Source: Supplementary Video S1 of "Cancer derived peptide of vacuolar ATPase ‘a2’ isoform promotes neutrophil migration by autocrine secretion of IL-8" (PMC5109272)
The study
The authors isolate neutrophils from the blood of healthy adult volunteers, treat them with a2NTD, a recombinant peptide from the N-terminal domain of the a2 isoform of vacuolar ATPase, and test whether it affects their shape, adhesion and migration.

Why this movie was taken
It is the pre-treatment recording in a set of three; the other two show cells after a2NTD (1 μg/ml) or after PBS, the vehicle control. Here nothing has been added yet, and the frames are labelled "Before treatment". The neutrophils (2.5 × 10^5 plated) are on a glass-bottom dish coated with 0.2% gelatin. Single greyscale panel; no fluorescent marker is mentioned. Olympus FV10i-LIV microscope, 600x with 1.8x zoom; no scale bar. The printed clock runs from 0 to about 12 min 9 s; the file has 98 frames but only about 10 distinct images, so many are repeats.

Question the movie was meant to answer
What are the shape and behaviour of the neutrophils on this surface before any treatment?

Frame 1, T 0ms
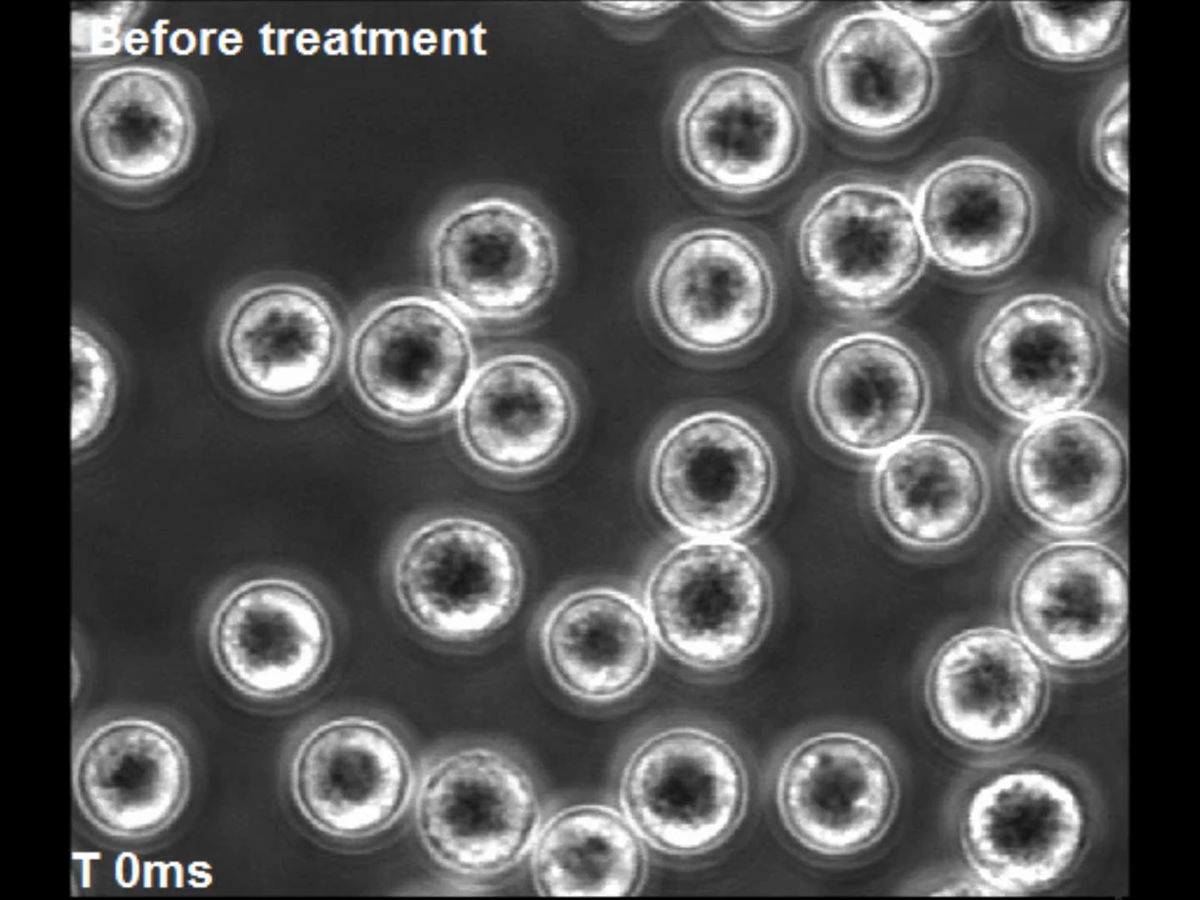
These are human blood neutrophils, short-lived phagocytes with a segmented nucleus and a granule-packed cytoplasm, built to leave vessels and crawl toward infection. A circulating neutrophil stays almost spherical because its wrinkled membrane is tethered to cortical actin (PMC6471475), and it stays weakly adhesive because its β2 integrins are mostly bent and inactive (PMC8417109). Chemoattractants normally break that symmetry: Rac and Cdc42 drive actin polymerization at a leading edge, RhoA and myosin II contract the rear (PMC8595366), and activated integrins grip the surface. The study asks whether a2NTD, a peptide from a tumour-associated proton pump subunit, triggers such changes, and this recording sets the untreated baseline.

At this moment the cells look resting. Nearly all have smooth, circular outlines, with no lamellipodium, tail or clear front and back, and the bright halos of this unlabelled, apparently phase-type image suggest they are still tall and rounded on the gelatin rather than spread flat. One cell at the upper right, touching a neighbour, already has a slightly scalloped upper margin, so small surface irregularities belong to the starting state. The coarse texture fits granules and a lobed nucleus, although the dark centres could partly reflect cell thickness, so I would not read lobes from them. Several cells touch in pairs or short chains while keeping their round shape; this is probably chance settling or weak contact rather than active aggregation. One frame cannot show how firmly they adhere or whether they move.

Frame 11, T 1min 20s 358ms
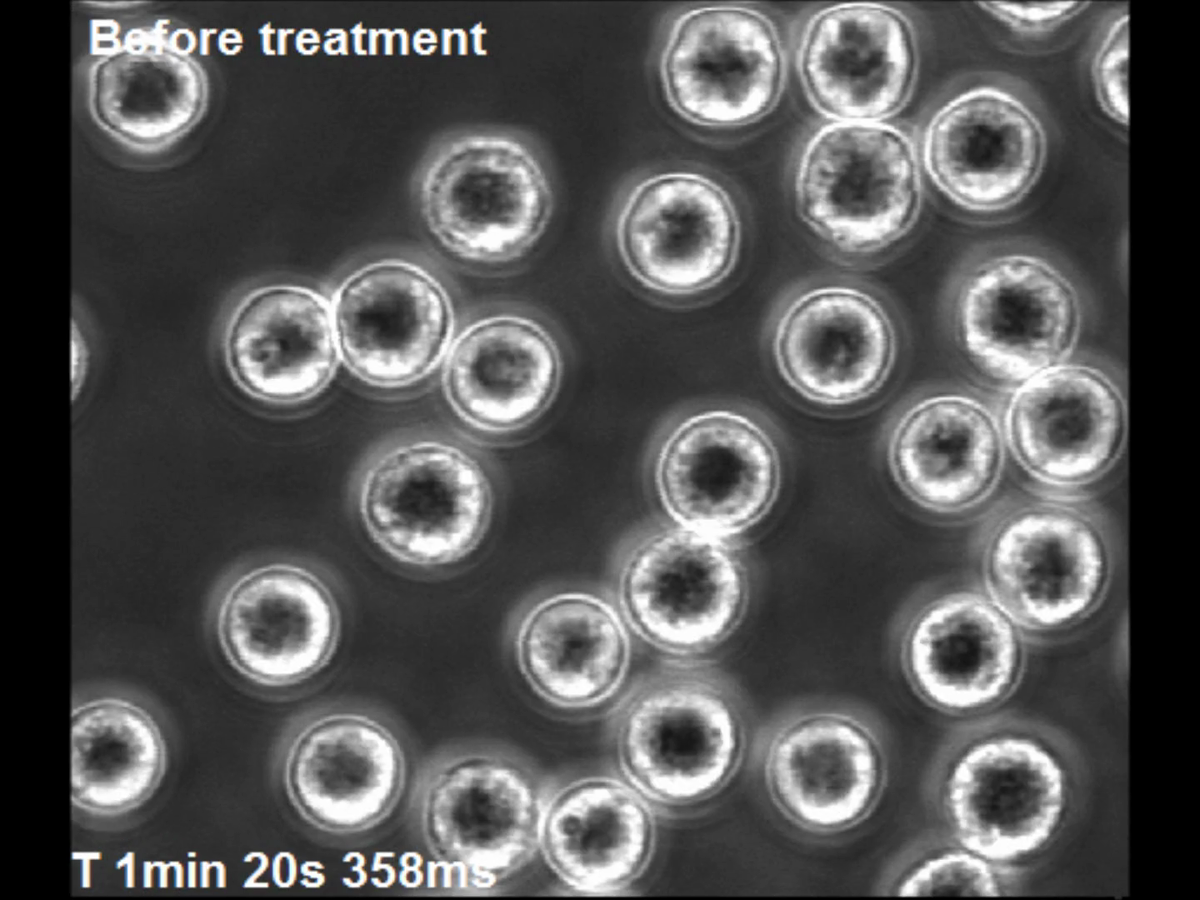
Over these 80 seconds the neutrophils shift while staying round, which looks more like passive drift of loosely held cells than crawling. Most move toward the same side of the field, typically by about 0.4 of a cell diameter and at most by 0.7. Crawling neutrophils can cover such distances, but these show no lamellipodium or tail. Because a few cells barely move while others travel far, stage drift alone cannot explain it. Weak flow or convection in the dish, with differing grip on the gelatin, probably does, though two time points cannot exclude some active movement.

The contacts are also weak: one pair on the right has separated, a cell has left the cluster of four, and other neighbours have newly met. This supports chance contact over stable aggregation. A few outlines look slightly angular, but these cells lie together along one edge of the field, so uneven imaging is as likely as a change in cortical tension, and none has become polarized. Interior textures have rearranged, which could reflect cell rotation, organelle movement or focus.

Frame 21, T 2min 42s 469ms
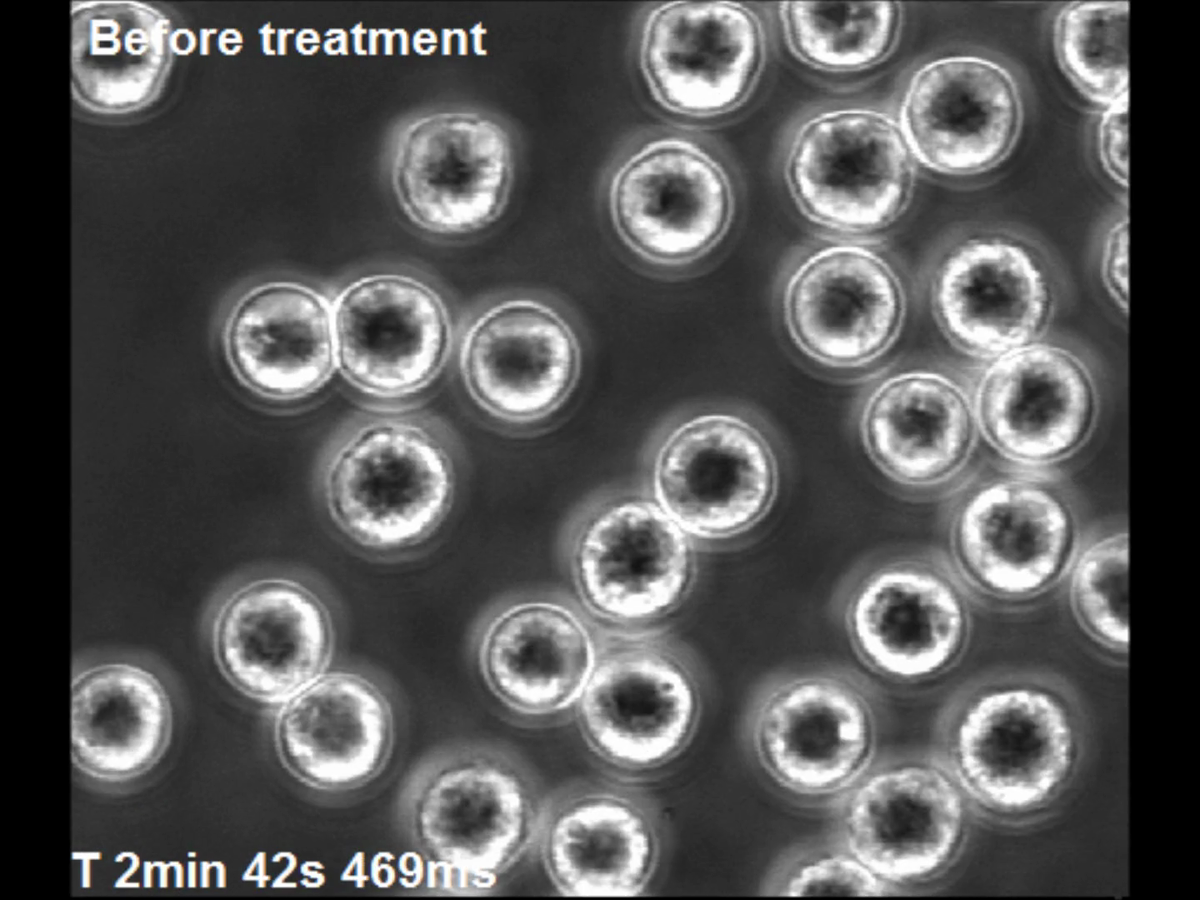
The neutrophils still look resting, and differences in their grip on the gelatin now show more clearly. Most drift together toward the upper left, by up to about half a cell diameter in 82 seconds, yet a few scattered among them, including two of the left-hand trio, stay almost in place. A shared direction with individual exceptions fits weak flow carrying loosely held cells past firmer-gripping ones. Because the stationary cells remain round, anchorage here does not require visible spreading; a few surface contacts could probably suffice.

Contacts keep changing. In the centre, one neutrophil has shifted around a nearly stationary neighbour while the two still appear to touch, suggesting a weak, pivoting attachment or simple rolling past. The trio's third member has separated from it by moving about 0.2 of a diameter to the right and slightly up. That only partly opposes the drift, and so small a step says little about independent migration. One cell near the upper left has become more squared. A cortical change could do this, but other cells toward the same edge of the field also look angular, so an imaging cause is possible. No cell shows a lamellipodium or tail.

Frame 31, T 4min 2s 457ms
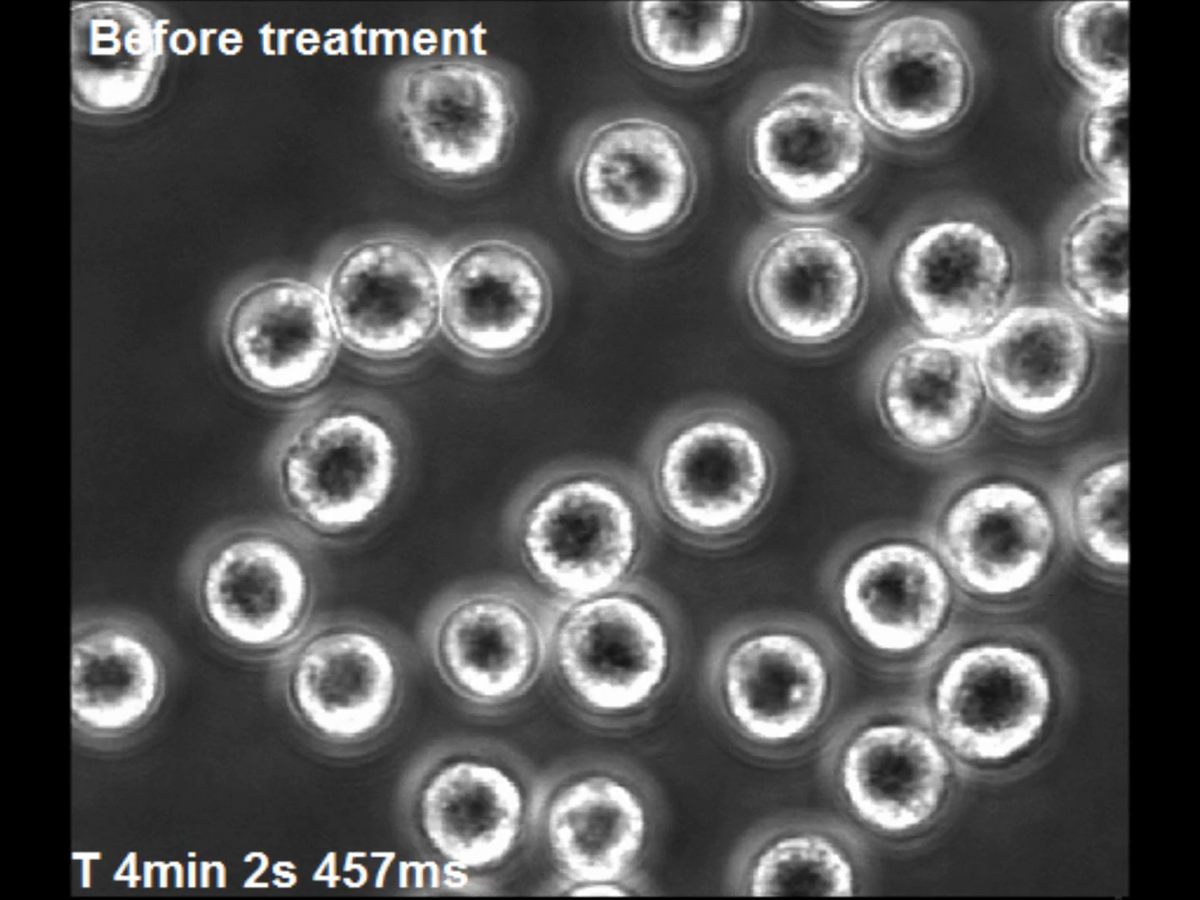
Most neutrophils remain round and loosely held, but two may show small changes at their surface. The squared cell near the upper left has a rougher, uneven margin on one side, and the cell below the trio has become slightly oval with a scalloped edge. Small actin ruffles would fit, as would blebs, in which the membrane bulges where the cortex weakens, and mild priming during isolation or contact with the surface could cause either. However, one upper-right cell was already scalloped at the start, neither cell has a sustained leading edge or tail, and a focus shift has removed the thin outer ring from many cells, including the anchored central one, so the reading is weak.

The general drift continues, by up to about 0.6 of a cell diameter, past a few nearly fixed cells. The central pair has come apart because one partner drifted off while the other stayed put, so the pivoting contact was weak. The trio's third member has rejoined it by moving up and left with the drift, while the middle cell has also crept up by about a third of a diameter. A lower-left pair has also begun to separate.

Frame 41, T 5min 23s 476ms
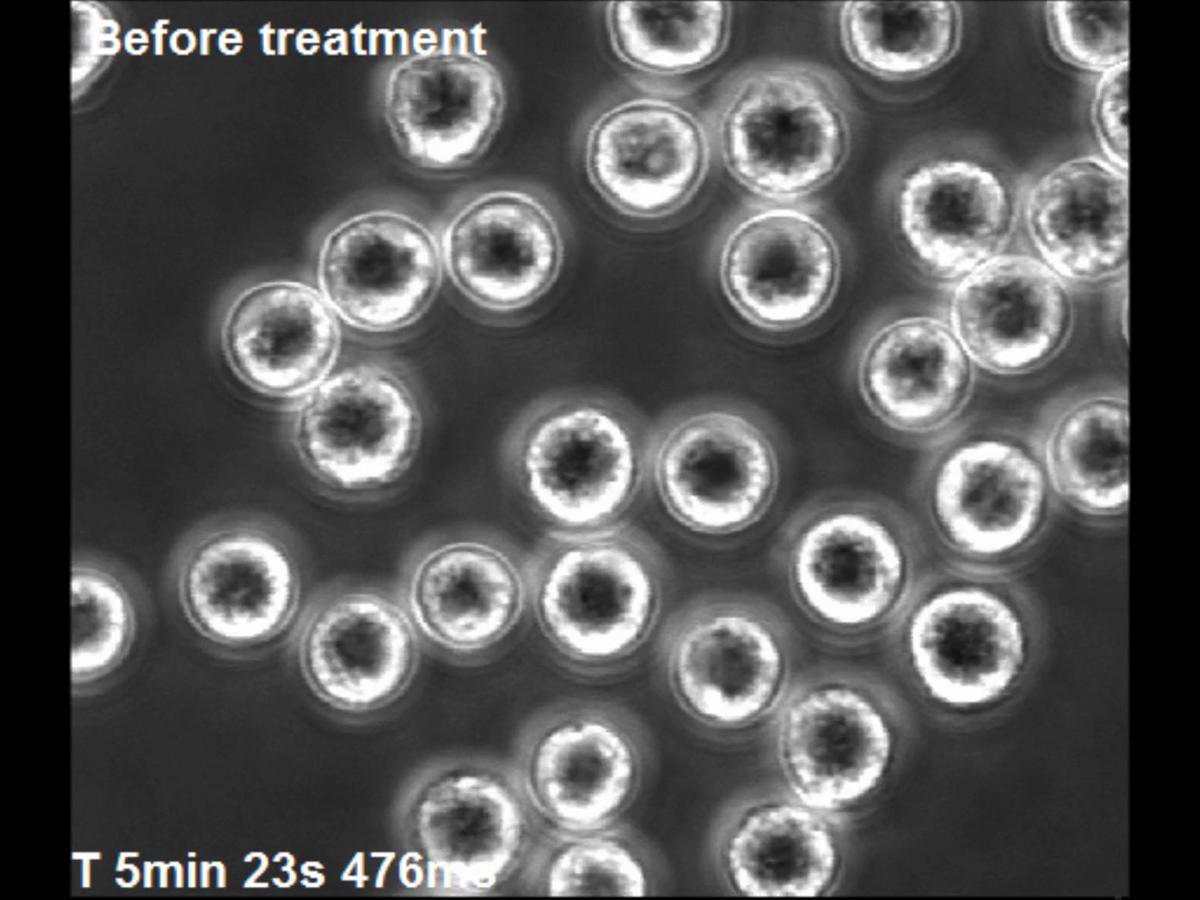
The neutrophils still look resting, and the possible surface activity noted earlier did not develop into polarization. The pitted side of the squared upper-left cell is less distinct, though its outline remains clearly angular, and the scalloped oval cell looks rounder. Brief ruffles or blebs taken back by the cortex would fit, but so would a change in focus. The oval cell has also moved up against the leftmost trio cell, but as a round body with no visible leading edge.

Most neutrophils keep drifting, mainly upward and to the left, by up to about 0.6 of a cell diameter. The leftmost trio cell and one central neutrophil stay put, so their grip outlasts this interval, while the trio's middle cell creeps up by a further quarter of a diameter. Several touching pairs on the right have parted while new neighbours meet, again favouring weak contacts. A bright internal spot in one drifting cell has changed sides, which could mean rolling or organelle movement.

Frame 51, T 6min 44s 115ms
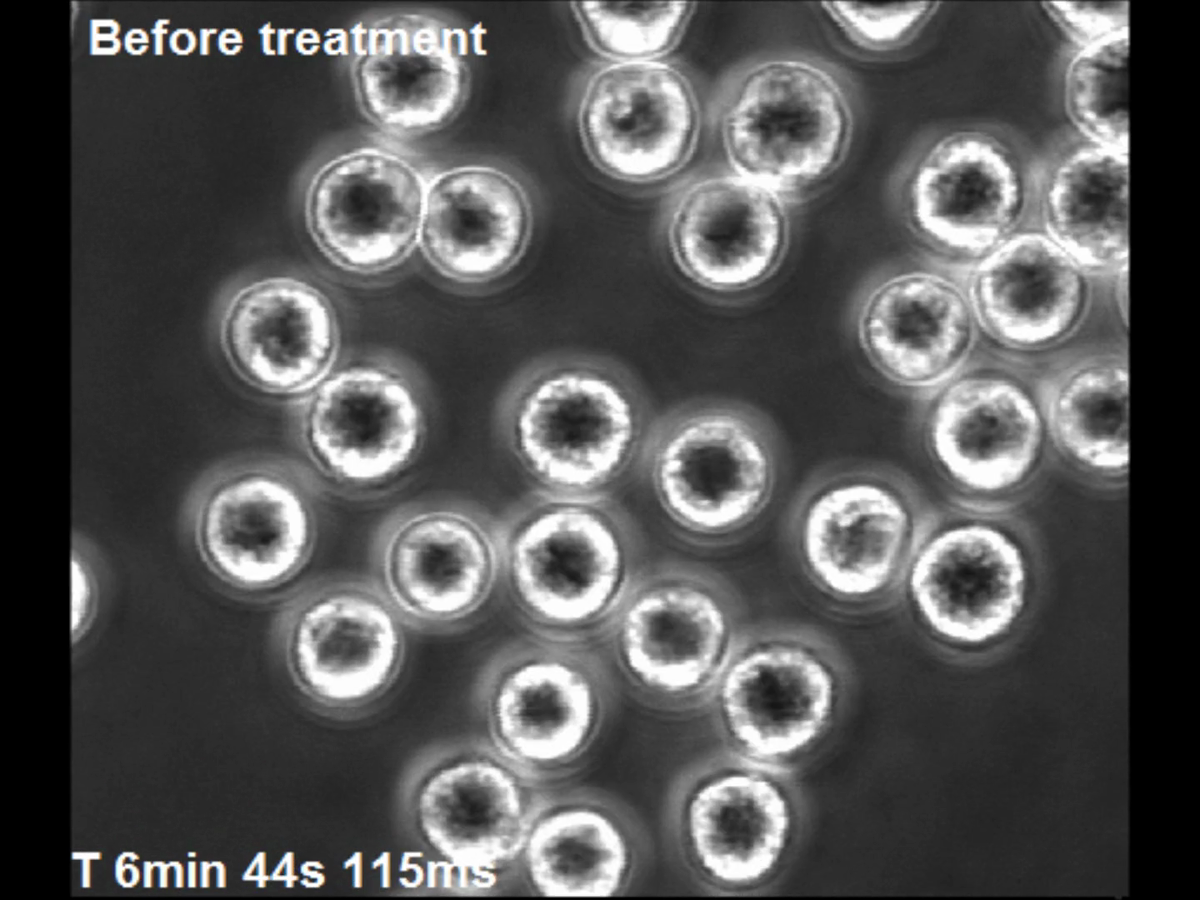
The neutrophils still behave as resting, loosely held cells, and the left-hand trio has now broken up. Its middle cell, which had been creeping upward for several minutes, has moved up by another half a cell diameter and now touches its right-hand partner, leaving the leftmost cell behind. It stays round, with no visible front or tail, so a weak, slipping grip explains this better than the start of crawling. The leftmost and central anchored cells stay put. The formerly oval cell has now stopped against the leftmost one, held either by that contact or by the gelatin.

Drift remains mostly upward, but central cells veer left while a few others veer slightly right, so the motion is not one uniform push; local flow, collisions or some active movement could contribute. One right-of-centre neutrophil has flattened on the side facing a neighbour and shows a bright internal band. Weak contact, a cortical change or cell rotation could cause this, but it is not polarization.

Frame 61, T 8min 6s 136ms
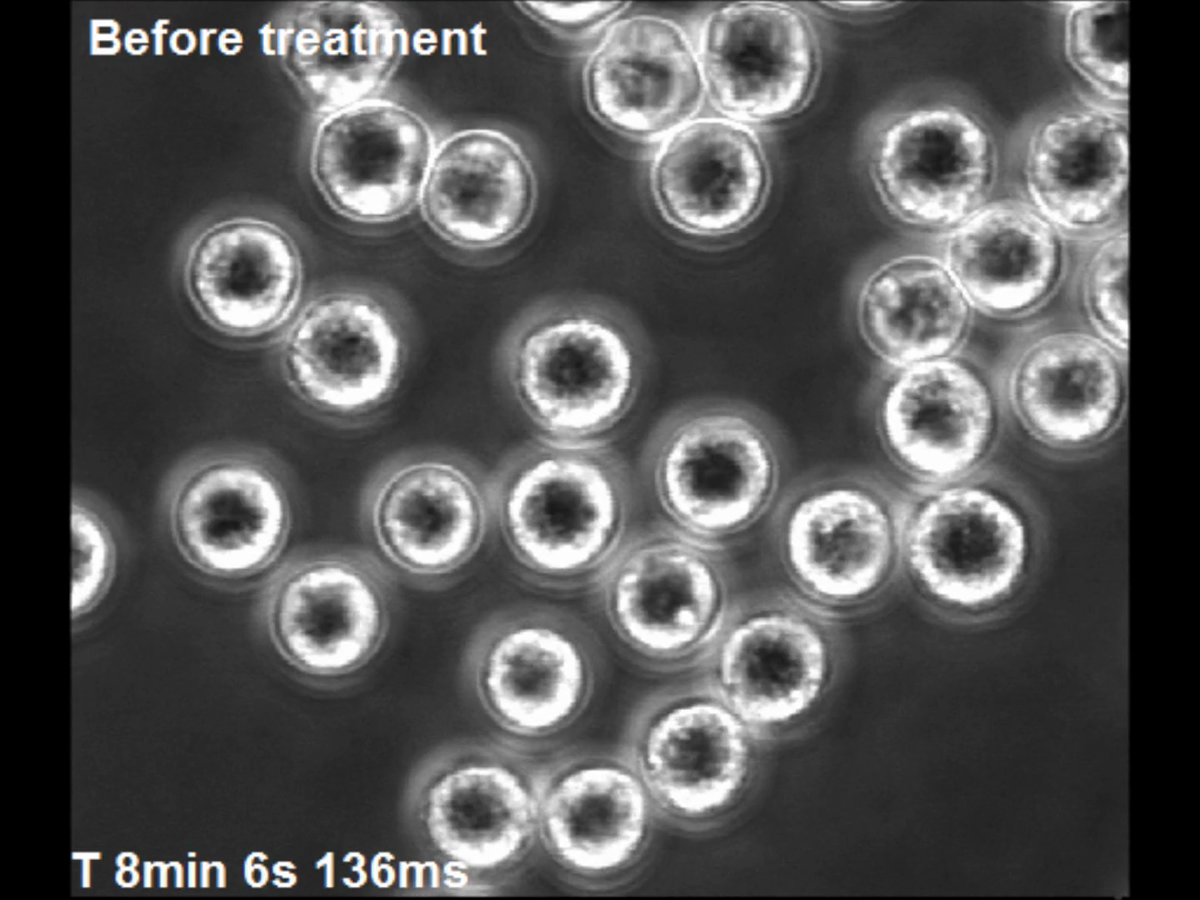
The neutrophils remain round and unpolarized, but a long-lasting grip has failed: the trio's leftmost cell, anchored until now, has shifted up and left by about two-thirds of a cell diameter. The formerly oval neighbour moved almost in parallel and stayed close. That suggests it had been stopped mainly by the anchored cell rather than by the gelatin, though shared flow could move both without any adhesion between them. Neither has a visible leading edge or tail, so loss of a few surface contacts still explains this better than crawling. The central anchored cell stays put while neighbours pass, so the gelatin still holds some cells.

Contacts keep changing. A lower cell has drifted about three-quarters of a diameter into a gap, linking up a loose chain, and three cells at the top have packed closer, with flattened facing edges that probably reflect passive deformation. The right-of-centre cell has rounded up and lost its bright band, which fits rotation, a brief cortical change or focus.

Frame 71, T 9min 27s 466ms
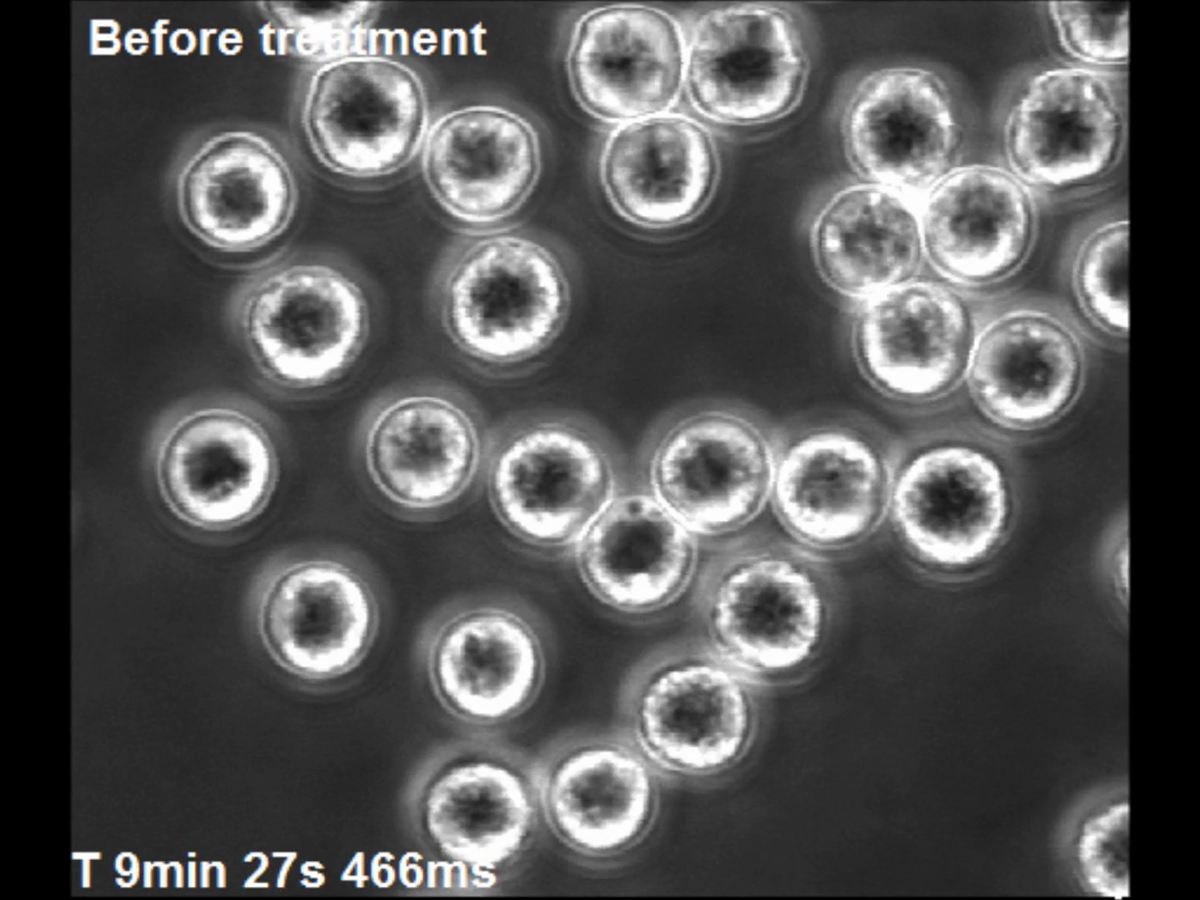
The neutrophils still behave as round, weakly held cells, and their drift keeps rearranging contacts without any polarizing. The trio's former leftmost cell moved up by about 0.7 of a diameter, while the formerly oval neighbour that had travelled beside it moved only about 0.4, so the two have parted. Their earlier parallel movement therefore probably reflected shared flow more than firm adhesion.

The largest shift, about 0.85 of a diameter up and left, carried a cell away from the neighbour below it in the centre. It shows no lamellipodium or tail, so passive transport remains the better reading, although crawling neutrophils, which move at roughly 5–20 µm/min (PMC10507112), can reach this speed.

The central anchored cell has not moved, and drifting neighbours now touch it from below and from the right, joining a curved chain. It probably acts as a passive obstacle. Two lower cells also stayed nearly in place, so grip on the gelatin still varies. Right-hand neighbours have packed closer, and cells are entering from the right edge, consistent with the leftward drift.

